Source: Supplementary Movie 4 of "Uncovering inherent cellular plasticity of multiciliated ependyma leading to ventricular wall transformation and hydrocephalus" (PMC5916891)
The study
The authors ask whether mature ependymal cells, the multiciliated glial cells lining the brain ventricles, keep a fixed identity. They study the transcription factor Foxj1 and the effect of culture conditions, using mouse genetics, primary cultures and live imaging.

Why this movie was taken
It shows primary ependymal cultures from foxj1CreERt2/+; R26R-tdT mice, kept in differentiation (low serum) medium. It is the comparison condition for movies of similar cultures moved to high serum proliferation medium. Tamoxifen-activated Cre, driven from the foxj1 gene, permanently switches on tdTomato, so the bright cells (shown in grey) are lineage-traced mature ependymal cells. tdTomato marks cell identity and outline; it does not report cilia or current Foxj1 level. Unlabelled cells may be present but are not visible. Single panel, one image per hour, 60 h in total. No clock or scale bar is visible in the frames seen; the scale is not given.

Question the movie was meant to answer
How do the shape, position and number of labelled ependymal cells behave over 60 h in differentiation medium?

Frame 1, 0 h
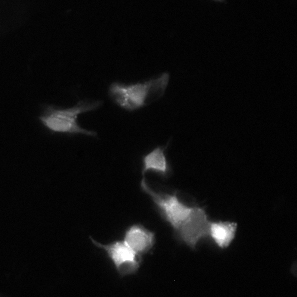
Ependymal cells normally form a single epithelial sheet lining the ventricles, held together by junctions, with tufts of motile cilia that help move cerebrospinal fluid. They arise from radial glia and, in vivo, are generally considered postmitotic; Foxj1 drives the motile-cilia gene programme and, from other work, is also needed to maintain the mature state. Here, cells that expressed foxj1 when tamoxifen was given are permanently marked by tdTomato, so they would stay traceable even if they later lost Foxj1 or their cilia. Low serum should favour the differentiated state, and this movie tests whether the cells then hold their shape, place and number.

At the start, roughly eight or nine labelled cells lie singly or in small groups, and the dark gaps may hold unlabelled neighbours. Several are compact and polygonal, and some abut closely, consistent with epithelial contacts, though junctions are not labelled. Others are less epithelial: one cell is drawn out into two arms, and a thin process bridges toward the small angular cell from the group below it. One frame cannot show whether these processes are stable or moving. Uneven brightness probably reflects reporter amount and cell thickness, and no cell shows an obvious division figure.

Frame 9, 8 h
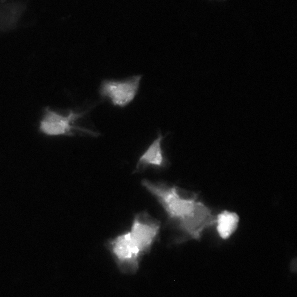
The ependymal cells keep their places but remodel their edges, so low serum has not frozen their shape. The uppermost cell pulls in its broad extension by about 3 h and becomes compact. The two-armed cell thins its arms, one now reaching faintly toward that neighbour. The small angular cell draws into a triangle, and the bridge to the group below has given way to a gap, so that contact was not a lasting attachment. In the lower pair, the brightest cell withdraws its long process between 5 and 7 h. Turnover of actin protrusions and substrate adhesions probably drives these changes, with little net migration.

The very bright cell at the end of the chain rounds up by 3 h and is still compact and lumpy at 8 h, tethered by thin strands. Staying round for about five hours without splitting makes ordinary mitosis unlikely; loss of adhesion, perhaps early death, fits better. Its concentrated brightness probably reflects thickness. No division is visible.

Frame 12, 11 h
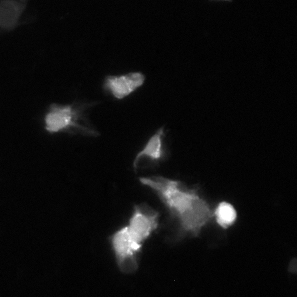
The ependymal cells keep adjusting their grip on the substrate but travel little. The triangular cell draws its lower corner into a thin, curved tail whose tip lies near the group's outstretched process. Because the tip stays while the body shifts slightly away, an adhesion probably still anchors it under tension; no renewed contact is clear. The two-armed cell's body edges toward its arms while the lower arm's tip holds its place, consistent with actomyosin contraction against anchored protrusions. The uppermost cell loses its pointed corner and becomes blunter, probably as an adhesion lets go.

The very bright cell has a knobbly, bleb-like surface at 9 and 10 h, then becomes a smooth sphere by 11 h, still tethered to the group. Blebs form when cortical contraction detaches the membrane. This fits poor adhesion or early death, but retained tdTomato and the lack of fragmentation argue against lysis so far. Prolonged mitotic arrest remains possible without a DNA marker. Labelled cell number is unchanged.

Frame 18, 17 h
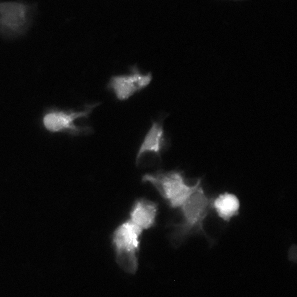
The ependymal cells keep contracting and re-extending, while the lower ones shift together. The triangular cell, chain and lower pair all move about a third of a cell body past the two upper cells, which hardly move, so uniform stage drift cannot explain it; an unlabelled cell layer may be carrying them. In the chain, the dimmer cell narrows as its margins bow inward between fixed points. A spike stands out near its border with the brighter neighbour from 14 h and persists, while thin processes splay from its far end. Concave edges pinned at their tips suggest actomyosin tension against a few adhesions. The two still abut, so their contact appears to outlast these edge changes, unlike the earlier bridge.

The triangular cell keeps its distance from the chain but fans out a faint front toward the uppermost cell as its tail shortens and broadens. The rounded dark area beneath it could be a thin lamella or an unlabelled neighbour. The two-armed cell smooths its rear but makes no net advance, so its earlier shift was not sustained. The uppermost cell sends out new points by 16–17 h.

The very bright cell, round for about 14 h, becomes knobbly again without splitting, which weakens mitosis further; renewed surface activity suggests it is stressed but not yet lysed. Labelled cell number is unchanged.

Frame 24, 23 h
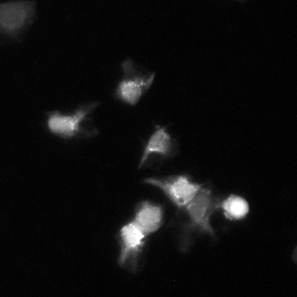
The ependymal cells are gathering their bodies while leaving thin, anchored extensions behind. The uppermost cell compacts into a rounder soma and, mainly from 21 h, spreads a faint lamella from the opposite side. The brightest cell of the lower pair also draws up, its broad skirt thinning into strands while contact with its partner holds. Actomyosin contraction with uneven adhesion probably explains both. Most cells share a small sideways shift that is probably stage drift, so it should not count as migration; the chain nevertheless closes on the two upper cells by about a quarter to a third of a cell body.

The triangular cell's curved tail straightens by 23 h, as if under tension, and its forward tip retracts, so that reach was not sustained. In the chain, the spike near the two cells' border shrinks by about 20 h, so it was temporary; the contact remains. A dark spot appears in the brighter cell at 20 h and persists, perhaps a vacuole or a gap.

The very bright cell, now round for about 20 h, still blebs without splitting or lysing. Labelled cell number is unchanged.

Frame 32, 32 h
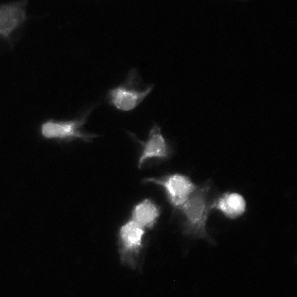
The ependymal cells shift their bodies against anchored extensions while the group draws closer. The brighter chain cell comes about a third of a cell body nearer to each of the upper cells and to the triangular cell, which stage drift cannot produce; contraction of linked or unlabelled neighbours could. The two-armed cell narrows into a rod as the faint sheet at its lower arm condenses, by 27–28 h, into a thin process; its upper arm lengthens and from about 29 h its tip reaches the uppermost cell's margin. The uppermost cell's soma moves a little away from its lamella, leaving curved extensions stretched behind.

The triangular cell starts a new side process around 26 h, which is longer by 31–32 h while its old tail shortens and curves, so tension on the tail has probably eased. In the chain, the dimmer cell spreads a faint veil at 26–28 h, then partly withdraws it. Its neighbour rounds up and its dark spot fades, more like a transient vacuole or gap than lasting damage.

The very bright cell, round for about 29 h, draws out into a short cone toward the chain at 31 h without moving closer, so its tether may bear tension. It neither divides nor lyses. At the field's edge, one cell slips from view, which is not evidence of death, and another, compact until now, sends out a thin process from about 28 h.

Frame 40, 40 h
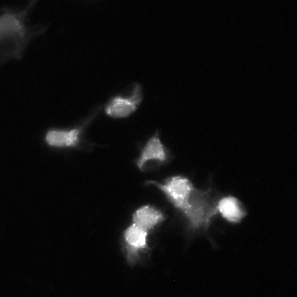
The ependymal cells continue to trade extensions without dispersing, and the long-rounded cell now hints at recovery. That very bright cell bulges and blebs toward the chain at 33–36 h, then becomes ovoid by 39 h, with a faint pointed margin on its outer side at 40 h, still tethered to the chain. Its surface may be re-adhering and starting to spread, which weakens the earlier suggestion of early death, although tension or continued blebbing could also deform it. It has not divided.

The uppermost cell gathers its two extensions by about 35–36 h, leaving an oval soma with one curved tail. The two-armed cell's lower arm fades while its upper arm persists, its tip still at the uppermost cell's margin; whether they adhere is unclear. The triangular cell withdraws its new side process, so that probe was temporary, and its base arches between two corners, probably under contractile tension. In the chain, the dimmer cell draws in its far margin while keeping contact with its neighbour.

The partly visible cell at the field's edge changes most: its compact outline gives way to several thin processes by 39–40 h, so remodelling can go further than in the central group. The abrupt common shift near 36–37 h moves the background too and is stage movement. Labelled cell number is unchanged.

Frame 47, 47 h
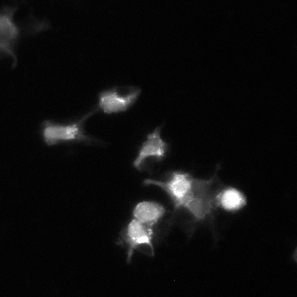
The ependymal cells keep reworking their anchorage without dividing or scattering. The dimmer chain cell flattens into a thin sheet pinned at several corners. From 41 h it lengthens and holds a spike that was only faint before, and by 43 h a rounded, thicker region shows within it, probably the nuclear area.

In the lower pair, the brightest cell gathers its skirt into two thin legs with an arched margin between them, probably contraction between two adhesions. Its contact with its partner holds.

The uppermost cell's soma shifts toward the two-armed cell, beyond the drift shared by the group. The arm tip stays at its margin for all seven hours, which makes adhesion, perhaps under tension, more likely. The two-armed cell also flares its rear and re-extends its lower arm.

The very bright cell is briefly lobed at 41 h, then a single smooth ovoid that keeps a tapered outer edge to 47 h. It therefore holds its partial change of shape, but does not spread or divide, so recovery remains unproven. A cell entering at the field's edge is not evidence of division.

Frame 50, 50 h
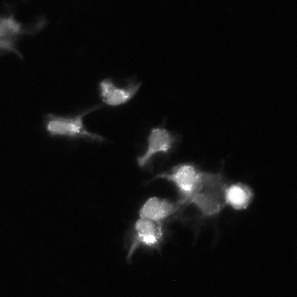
The ependymal cells are making a new link while releasing older anchorage, so their contacts stay negotiable after two days in low serum. The upper cell of the lower pair, previously blunt toward the chain, draws out a point from 49 h, and by 50 h a faint band joins it to the brighter chain cell's lower corner. Beside this band, thin labelled processes close around a rounded dark space, perhaps an unlabelled cell. Overlap without adhesion remains possible, and the earlier lost bridge warns that this link may not last.

Its partner loses one of its two legs by 50 h, while the other stays extended, consistent with release of one adhesion. The triangular cell rounds its soma as its arched base collapses, leaving one club-ended tail, probably because contraction overcame weaker attachments. The two-armed cell thickens its lower arm, and its upper arm still reaches the uppermost cell's margin.

The very bright cell smooths its pointed outer edge and now abuts the dimmer chain cell, still without dividing or lysing. Most cell bodies shift together by about a quarter to a third of a cell body, while the lower pair's remaining leg tip and the chain's tail tip hardly move; stage drift alone would have carried these tips along, so some of the shift is probably real. The cell lost at the field's edge probably just moved out of view.

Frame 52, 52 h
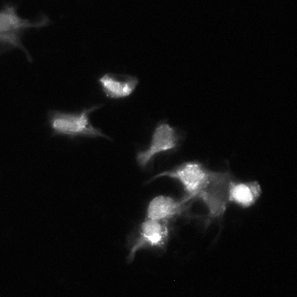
The ependymal cells strengthen one contact and lose another. Between the lower pair and the brighter chain cell, the faint link becomes a straighter, clearer band by 52 h, so it has lasted at least two hours and may be bearing tension, though junctions remain unlabelled. The uppermost cell instead moves off the two-armed cell's arm tip, which stays almost where it was. The two cell bodies are no farther apart, because the two-armed cell shifts too, so what is lost is the contact rather than the neighbour. The tip was probably held by the substrate, or any adhesion to the uppermost cell was weak. The uppermost cell also joins its two horns with a thin margin, probably a lamella spread between them.

In the lower pair, triangular cell and brighter chain cell, bodies shift together while tail tips stay put, which drift alone cannot explain; contraction against anchored tails, perhaps with pull through linked or unlabelled neighbours, fits better. The triangular cell's tail tip fans out.

The very bright cell pushes out a dimmer, textured lobe away from the chain, either a bleb or attempted spreading. No division is visible.

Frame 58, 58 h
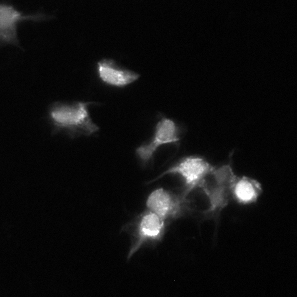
The ependymal cells pull in extensions and reshape their sheets, still without dividing. In the chain, the dimmer cell contracts from a broad veil into a narrower, strutted body, opening gaps beside its brighter neighbour from about 54 h; their contact is now reduced to thin bridges. The rounded dark space ringed by processes between the chain and lower pair persists and widens to about one cell body, so it may hold an unlabelled cell, though a simple gap is possible. The upper cell of the lower pair rounds up as its link to the chain softens into a faint veil, so the taut band of 52 h was not a stable attachment, though some connection remains.

The triangular cell's base sharpens into a bright straight ridge from 53 h, extending past the soma by 58 h, probably a thickened, contractile edge held between adhesions. The two-armed cell loses its lower arm's long tip by 57–58 h, leaving a blunt, ruffled margin. The uppermost cell fills in between its horns and moves farther from the triangular cell and chain, but no farther from the two-armed cell's body.

The very bright cell's lobe shrinks to a thin rim, so it did not achieve lasting spreading, yet it remains one intact cell.

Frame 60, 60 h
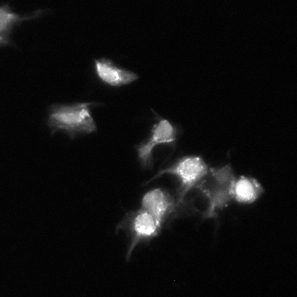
The ependymal cells finish as they began, reworking extensions while their bodies stay near their neighbours. The lower pair moves away from the chain by more than the small shift shared with other cells, yet its tail tip stays put and the two cells remain in contact. The upper cell's veil toward the chain fades a little more but can still be traced, so that link is weakening, probably as adhesions let go under contraction. The two-armed cell flattens and fills its blunt arm into a fringed sheet, probably a lamella. The triangular cell sends up a thin new spike by 60 h, while its basal ridge shortens slightly.

The very bright cell points its outer margin again but remains one rounded, intact cell, so recovery is still unproven.

Over 60 h, the eight cells that stay in view neither divide nor visibly die. Their positions are less fixed than their number: relative to the two-armed cell, the others have moved by about one to nearly two cell bodies, although labelled neighbours have not dispersed. In this small field, low serum is compatible with stable number despite plastic shape and slow rearrangement; tdTomato cannot show whether cilia or Foxj1 persist.

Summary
Ependymal cells normally form a ciliated epithelium. Here, tdTomato-traced cells keep labelled neighbours for 60 h but continually remodel their edges, probably through actin protrusion, actomyosin contraction and uneven adhesion. By 8 h, the bridge from the chain to the triangular cell has broken and the two-armed cell has thinned its arms. From about 8 to 17 h, the triangular cell, chain and lower pair slide together past the two upper cells, and from 17 to 36 h the chain closes on those cells by about one cell body. Many cells meanwhile gather their bodies against anchored extensions. The two-armed cell's arm reaches the uppermost cell from about 29 to 50 h, then the uppermost cell moves off its tip. At 49–52 h, a band links the lower pair to the chain; it then weakens but is still traceable at 60 h. The lower pair keeps its contact, while the chain's narrows to thin bridges by 58 h. The very bright cell rounds by 3 h and stays compact, blebbing at times, without dividing or lysing. All eight continuously visible cells are present at 60 h.

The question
Partly answered. Number: the hourly series shows no division or obvious death among the eight cells kept in view; cells crossing the field's edge do not count. Shape: plastic but compact, as the two-armed cell passes from forked to rod-like (40 h) to sheet-like (60 h), while a partly visible edge cell becomes multi-processed after about 28 h. The skeleton length of the labelled area grows about 1.6-fold, against about 4-fold in the study's high-serum companion movie, where cells put out long branched processes. These are single fields, and entering cells add to both figures. Position: not fixed, since cells rearrange by one to nearly two cell bodies relative to the two-armed cell without dispersing. Cilia and Foxj1 are not reported.

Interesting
The chain approaches the two upper cells mainly between 17 and 36 h. It ends about one cell body nearer the two-armed cell, but its approach to the uppermost cell is undone after about 40 h as that cell moves away. Unlabelled neighbours may form a contracting or flowing sheet that carries them. I am fairly sure of the relative movement, unsure of its cause. A membrane dye with displacement mapping, laser cuts and myosin inhibition would test this.

The very bright cell stays rounded or ovoid for about 57 h. In the study's high-serum division movie, a cell rounds for a single hourly frame and is two cells in the next, so ordinary mitosis is very unlikely here. Partial loss of adhesion alone can make interphase cells round up, as shown in HeLa cells (PMC10165398); stress is also possible. I am sure of the persistence, not the state. DNA, caspase and phospho-histone H3 markers, with a membrane-integrity dye, would separate these.

Contacts differ in lifetime: the lower pair stays joined, while process-based links last from a few hours to about 20 h. Mature junctions may hold the pair, while the links may be exploratory or simply overlap. I am moderately sure of the difference, not the mechanism. Live N-cadherin or ZO-1 with high-resolution imaging, plus cadherin blocking, would test it.

